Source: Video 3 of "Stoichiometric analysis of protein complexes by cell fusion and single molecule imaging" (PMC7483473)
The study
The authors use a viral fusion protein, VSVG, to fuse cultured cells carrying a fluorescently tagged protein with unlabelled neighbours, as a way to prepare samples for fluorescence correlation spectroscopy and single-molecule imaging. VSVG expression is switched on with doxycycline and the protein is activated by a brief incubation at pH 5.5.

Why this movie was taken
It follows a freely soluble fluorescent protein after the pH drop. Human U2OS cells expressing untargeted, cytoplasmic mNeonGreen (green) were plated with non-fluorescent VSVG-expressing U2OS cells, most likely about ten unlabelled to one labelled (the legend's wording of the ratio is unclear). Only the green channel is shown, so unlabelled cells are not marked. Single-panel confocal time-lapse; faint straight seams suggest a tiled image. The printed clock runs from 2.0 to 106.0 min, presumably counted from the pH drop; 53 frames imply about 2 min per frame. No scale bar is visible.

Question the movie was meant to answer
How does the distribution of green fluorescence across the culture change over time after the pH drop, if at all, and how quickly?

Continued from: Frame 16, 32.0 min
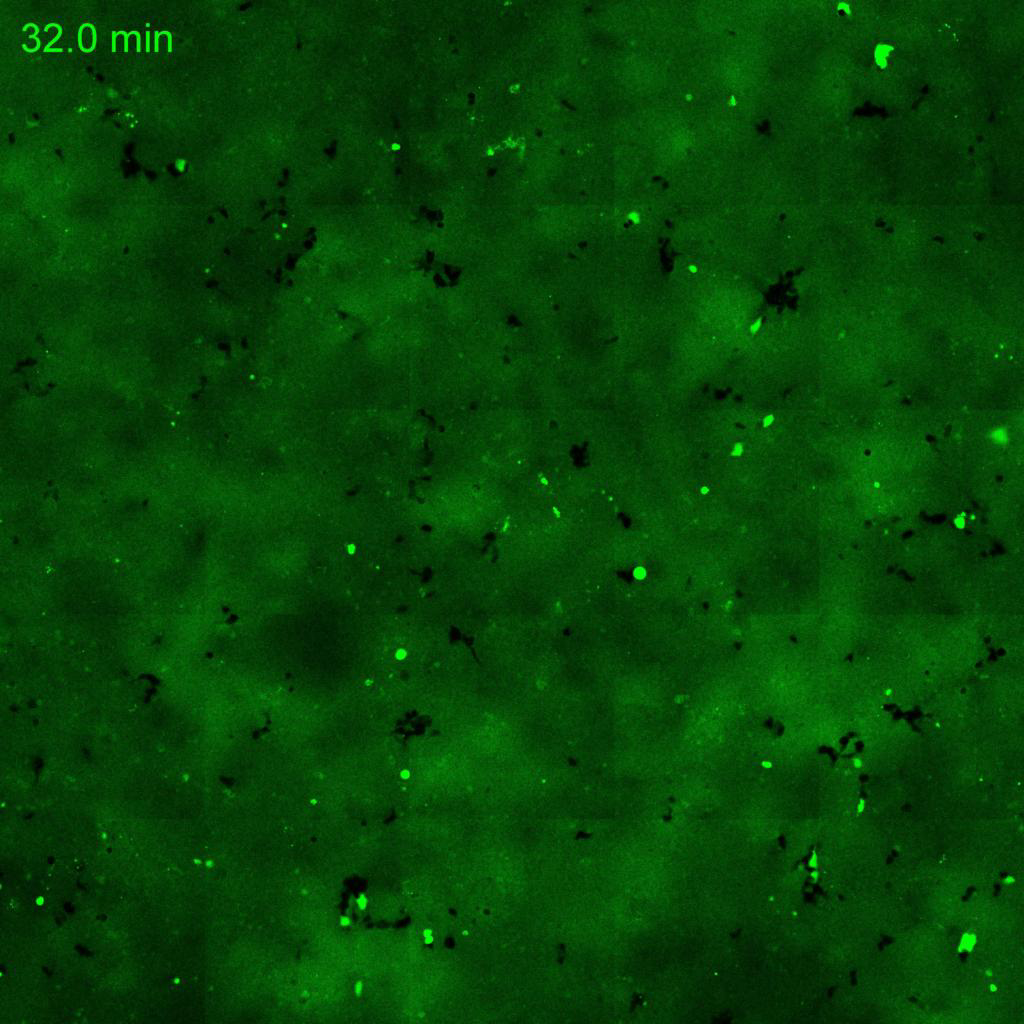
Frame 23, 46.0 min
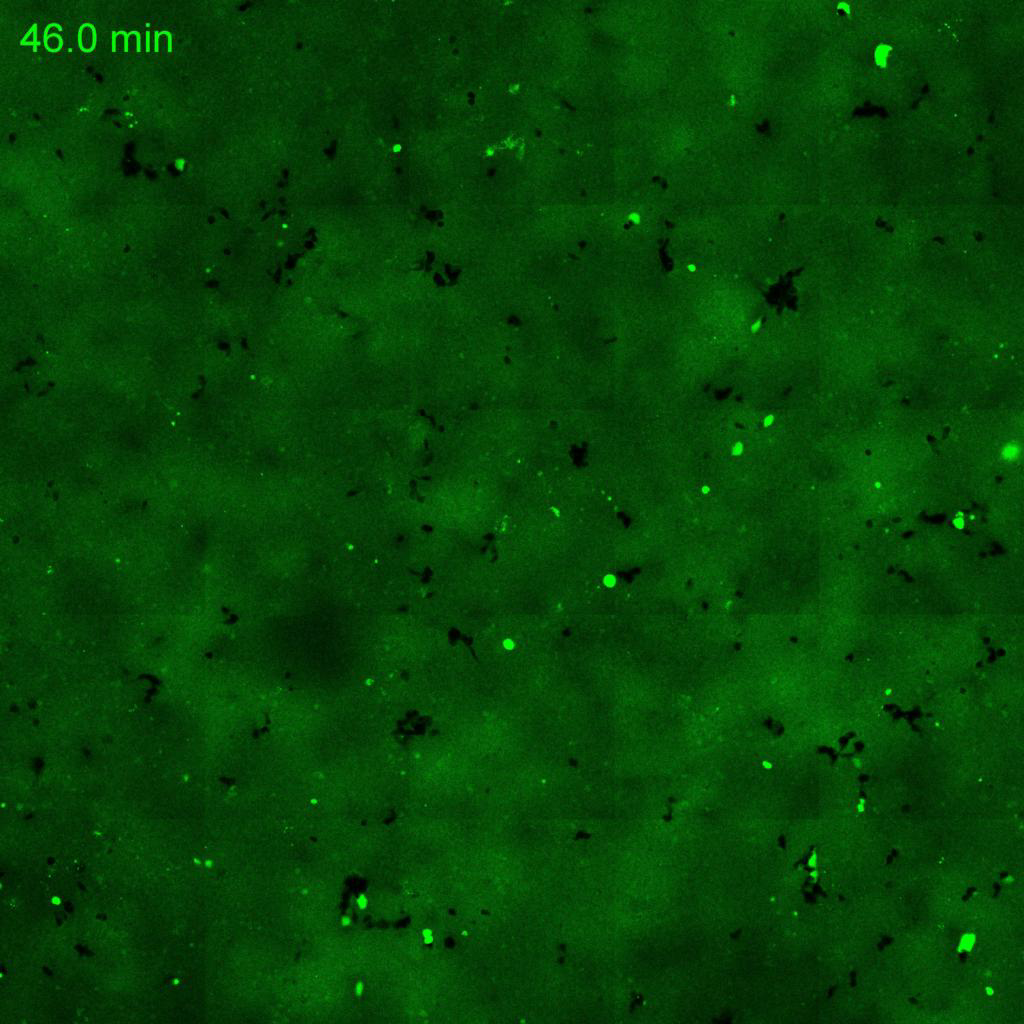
The syncytia are now close to an even cytoplasmic pool: the remaining haloes flatten only slightly over 14 min, so little gradient is left to drive mNeonGreen between cells.

The clearest changes are in round cells outside that pool. One travels roughly nine of its own diameters across the sheet while staying saturated. The larger one beside the central, three-cornered gap shifts about two diameters the opposite way, from one side of the gap to the other, and stays next to it. The first is much faster than U2OS cells usually crawl, so such cells are probably rolling loosely on top, and their intact brightness argues that they have not fused. Two other compact cells shrink and fade within about 2 to 10 min without leaving a halo. Lysis, detachment or late fusion could all explain this, since a large syncytium would dilute one small cell's protein.

The broad dim area left of centre still does not fill. Its smooth sides and straight upper edge along a tile seam make an imaging loss there likelier than a front of unfilled cytoplasm.

Most gaps hold their shape, so there is still no general contraction.

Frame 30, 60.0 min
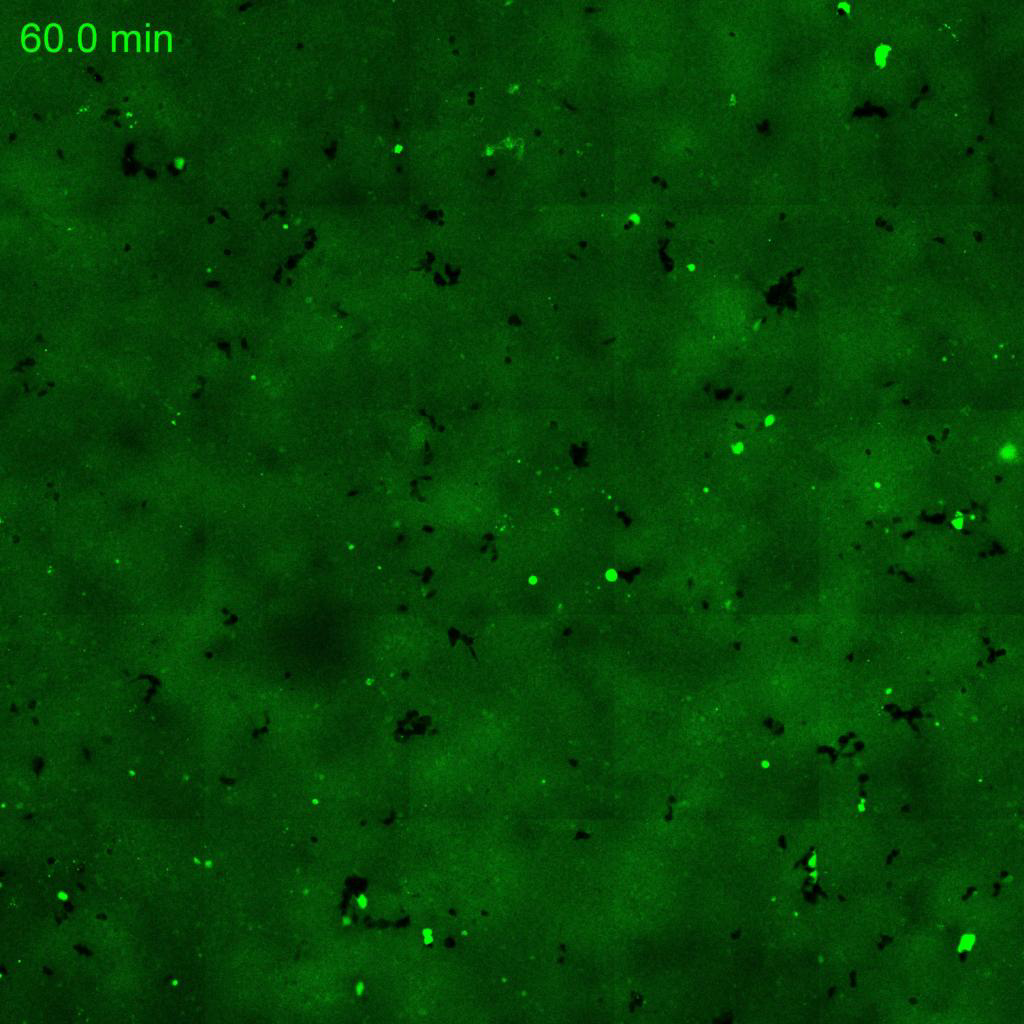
The fused sheet is now close to a steady state: with so little gradient left, mNeonGreen has almost no net flow, and the broad haloes barely change over 14 min. The patchiness that remains may reflect differences in cell thickness or focus, or areas still weakly connected. In the dim area left of centre, the upper border changes abruptly along a tile seam at 54 to 56 min and then returns, so the same cells look darker or brighter depending on how they were imaged; this favours an optical or focus cause.

A few compact donors still lose their protein separately. The oval beside the star-shaped gap shrinks and fades steadily through the interval until it nears the level around it, as a slow leak through a narrow pore would, whereas a small round donor right of centre shrinks within about 2 min. Neither leaves a halo, so late fusion, lysis or drift out of focus remain possible. A loose round cell drifts unevenly toward the donor at the central gap but stays several diameters away. It looks ragged at 52 min and smaller afterwards, just as it crosses a tile seam, so a change of height or focus explains this better than loss of a piece.

Most gaps hold their shape, so one hour has brought no sheet-wide contraction.

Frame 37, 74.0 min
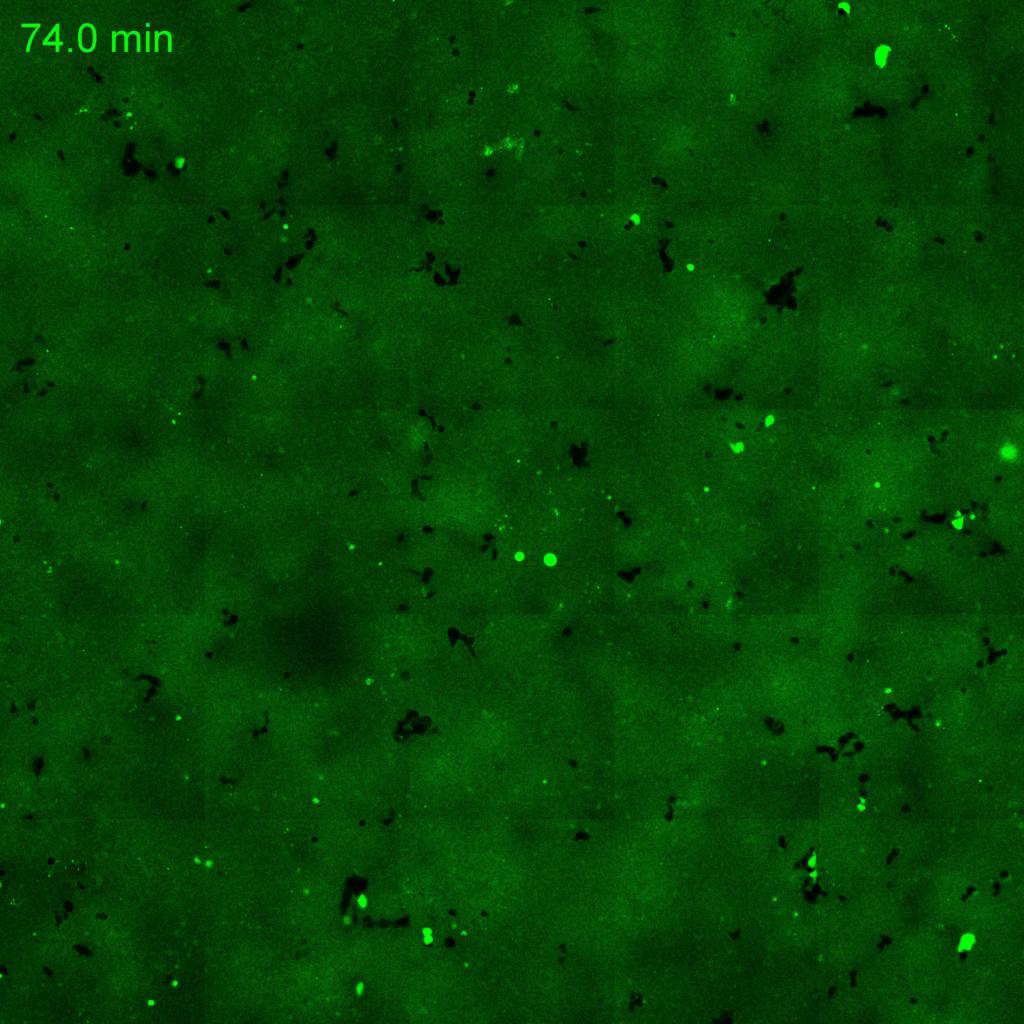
The fused sheet has reached a near-steady distribution of mNeonGreen: remaining haloes and dim areas barely change over 14 min, and the gaps hold their shape, so there is still no general contraction.

Events are now confined to individual cells outside the shared pool. The large round donor leaves the three-cornered gap and nears its smaller neighbour within about 4 min; the pair drift together almost touching, then part by 72 min. The smaller one also regains apparent size, which fits a cell changing height and not one that has lost a piece. Their reversible, uneven motion fits loose cells rolling or carried by fluid. That they stay separate says little about which of them carries VSVG: the acid pulse is presumably long over, and rhabdovirus G is known to return to its pre-fusion state above pH 7 (PMC3280520).

Three other compact donors lose their signal at different times: one at right of centre within about 4 min, one near the lower-left edge early on, and one near the upper-left gaps only after 66 min. Bleaching would not single them out. Without haloes, and so late, lysis, detachment or drift out of focus seem likelier than late fusion, although dilution into a large syncytium remains possible.

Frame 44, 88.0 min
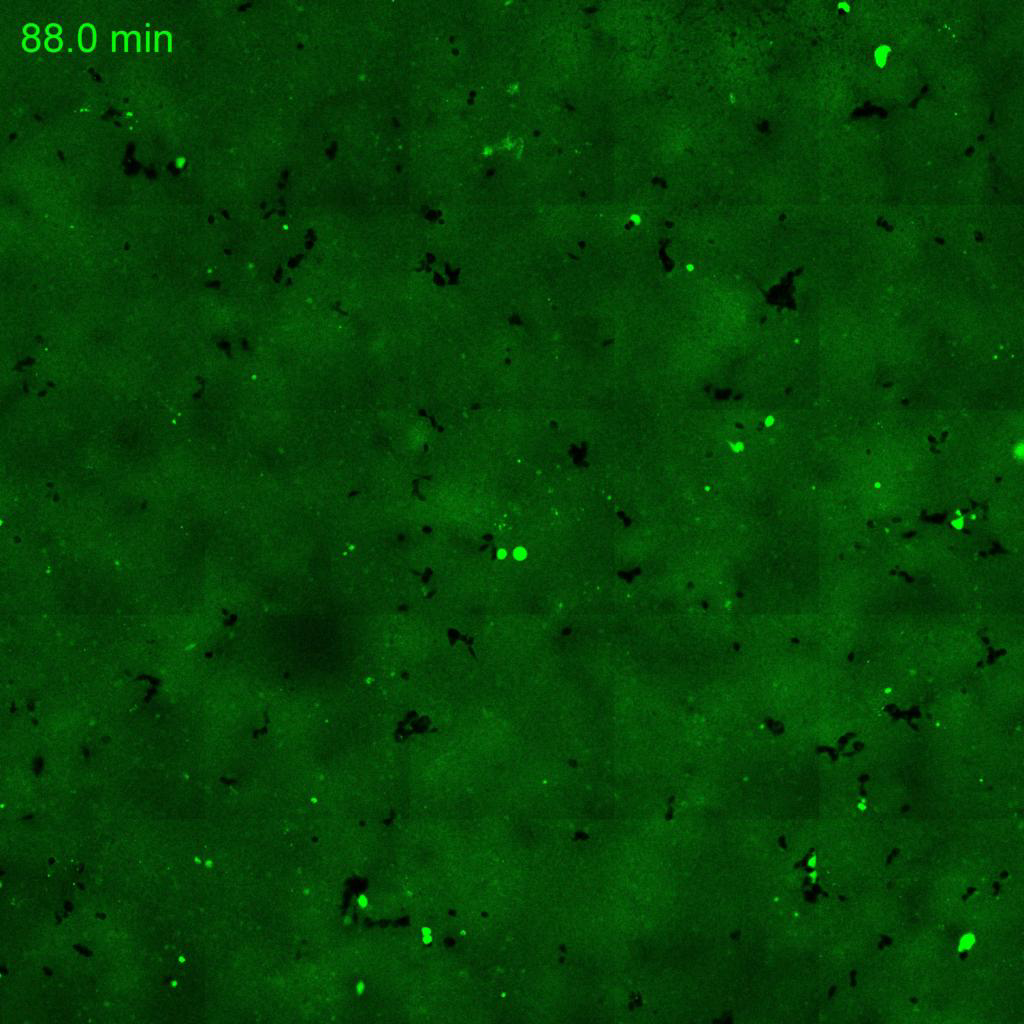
The fused sheet stays at its plateau. Its brighter and dimmer areas and most gaps barely change, and a few small slits near the centre even look shorter, so the syncytia are not contracting at this stage.

The movement is confined to loose cells and particles. The two round donors come together by 82 min, then change their orientation around each other several times while drifting, and end almost touching. They stay distinct and saturated, perhaps weakly stuck together or carried by the same fluid motion; without renewed acid, no fusion would be expected whether or not they carry VSVG. Near the lower-left edge, another small donor or fragment drifts past a stationary neighbour.

A small bright body left of centre fades by 78 min, brightens again at 84 min, then dims while drifting steadily. Movement through the focal plane probably explains this, and could also account for the disappearance of other small, isolated bodies.

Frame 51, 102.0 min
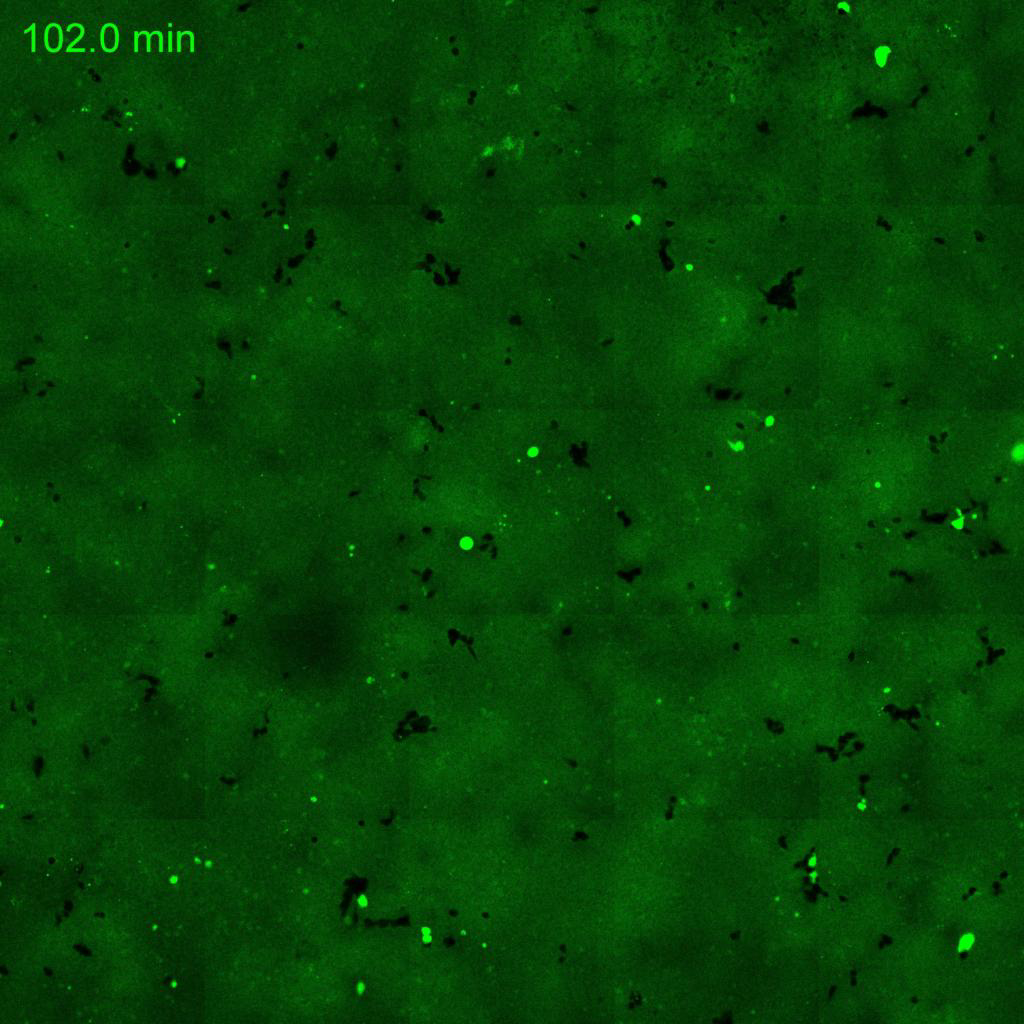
The fused sheet stays at its plateau: its brighter areas and most gaps keep their shape, so mNeonGreen has no visible net flow left and contraction remains absent. The dim area left of centre also persists, but its upper border again changes briefly along a tile seam at 92 min, as it did at 54 to 56 min, favouring an optical or focus cause over unfilled cytoplasm.

The two round donors stay touching or close until 98 min, the smaller working about halfway around the larger, then part within 4 min in different directions, so any adhesion is weak. Both remain at the display ceiling, so a partial exchange of protein between them would not show, though neither has drained. Because VSVG returns reversibly to its pre-fusion state above pH 7 (PMC3280520), contact this late says little about which cells carry it.

Two smaller bodies at the left drift the same way as the smaller donor, perhaps in a weak flow, although the larger donor moves differently.

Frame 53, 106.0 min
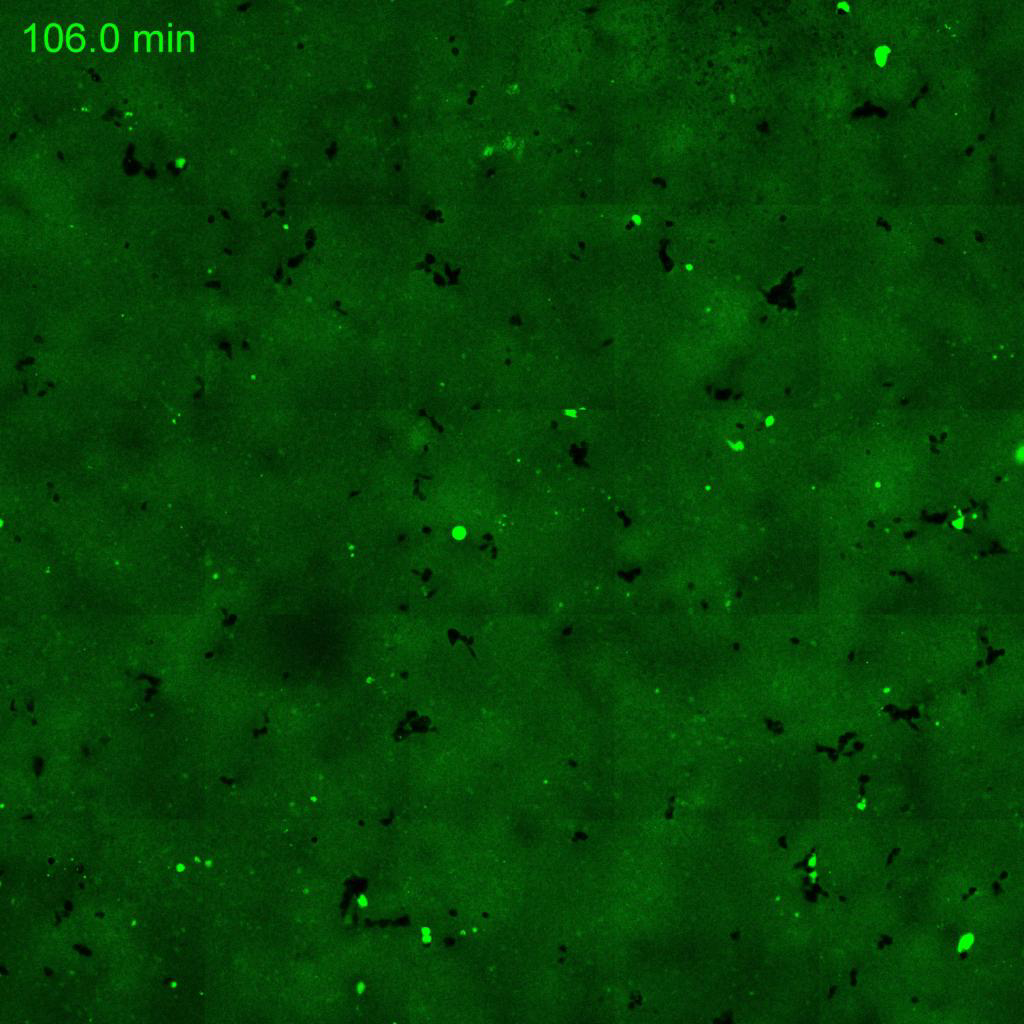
The fused sheet ends at its plateau: brighter and dimmer areas and the gaps keep their shape, so mNeonGreen shows no visible net flow and contraction is still absent.

Only loose bodies move. The smaller round donor travels several of its own diameters toward the upper right, then appears as a sliver and a cut piece at a tile seam. It was probably caught crossing between tiles scanned at different moments, so this is not evidence of lysis. The larger donor moves about one diameter the other way and stays round and saturated. Small bodies at the left drift in differing directions, which weakens my suggestion of a shared weak flow.

Overall, the steepest mNeonGreen gradients collapsed within about 10 min, longer-range levelling continued to roughly 30 to 46 min, and little changed afterwards. Early gain in recipient areas fits diffusion through VSVG-fused cells, although without a neutral-pH control the movie alone cannot prove the trigger.

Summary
U2OS donors carrying soluble mNeonGreen share their cytoplasm with unlabelled VSVG-expressing neighbours. At low pH, VSVG is known to refold and merge apposed membranes. Because VSVG cells can also fuse with one another, donor protein could diffuse through chains of recipients. At 2 min, saturated donor clusters already had haloes reaching into neighbouring territory. By 8 min about half of the difference between donor and recipient areas was gone and the clusters had become broad, merging haloes. Compact ovals, probably donor nuclei, held their protein longer; about half had blended in by 12 min and most by 22 min. Levelling between distant areas was slower: about a tenth of the original difference remained at 32 min, it shrank slightly to 46 min, and then stayed near a plateau to 106 min. Recipient areas gained signal while donors lost it, and total fluorescence fell only about 4% after 10 min, so redistribution explains the change and bleaching is minor. Some compact, saturated donors stayed outside the shared pool; many of these faded one by one, and a few loose ones drifted. The gaps kept their shape, with no sheet-wide contraction.

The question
MNeonGreen goes from concentrated donor clusters to an almost even sheet. Half of the donor-to-recipient difference is lost between 2 and 8 min and nearly nine tenths by 32 min, with slight further evening to 46 min and beyond, in line with the 30 to 40 min equilibration in the authors' legend. Broader patterns level more slowly: those roughly 10, 20 and 40 nuclear lengths across fall to about a third by 12, 22 and 30 min. That is less than the fourfold delay per doubling that diffusion through one uniform medium would give, so cell boundaries or pores still opening probably shape the rate. Rates are approximate: spread had probably begun by 2 min, bright donors are saturated on the display, and there is no scale bar. The movie supports the mechanism only partly. Recipient gain fits diffusion through VSVG-fused cells, and in the paper's separate brightfield movie cell outlines fade by 19 min and are largely gone by 38 min, but here membranes are unmarked and no frame before the pH drop, neutral-pH control or VSVG-free control is shown.

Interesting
Compact ovals outlasted the bright cytoplasm around them at 8 min, then faded, the typical one keeping an eighth of its excess at 12 min. Donor nuclei may release mNeonGreen slowly through nuclear pores; EGFP re-equilibrates across the COS-7 nuclear envelope within about 5 min (PMC2843706). Moderately sure, as small, late-fusing donors could look similar. A nuclear marker, tagged proteins of different sizes and nuclear photobleaching would test this.

The halo beside the ragged gap at lower right kept a sharp step, level on both sides, while others blurred: about fourfold at 8 min, twofold at 16 min, and almost gone by 60 min. Narrow or late pores, or a route around unfused cells, may restrict exchange there; that exchange is restricted is fairly sure, the cause is not. A membrane dye, a VSVG marker and photobleaching on one side would distinguish these.

Two round donors (side by side at 74 min) touched repeatedly without draining, although saturation would hide a partial exchange between them. They may lack VSVG, be dying, or have met after VSVG returned to its neutral-pH form, as is known to happen (PMC3280520); the cause is uncertain. A viability dye, a VSVG label and a second acid pulse during contact would help separate these.

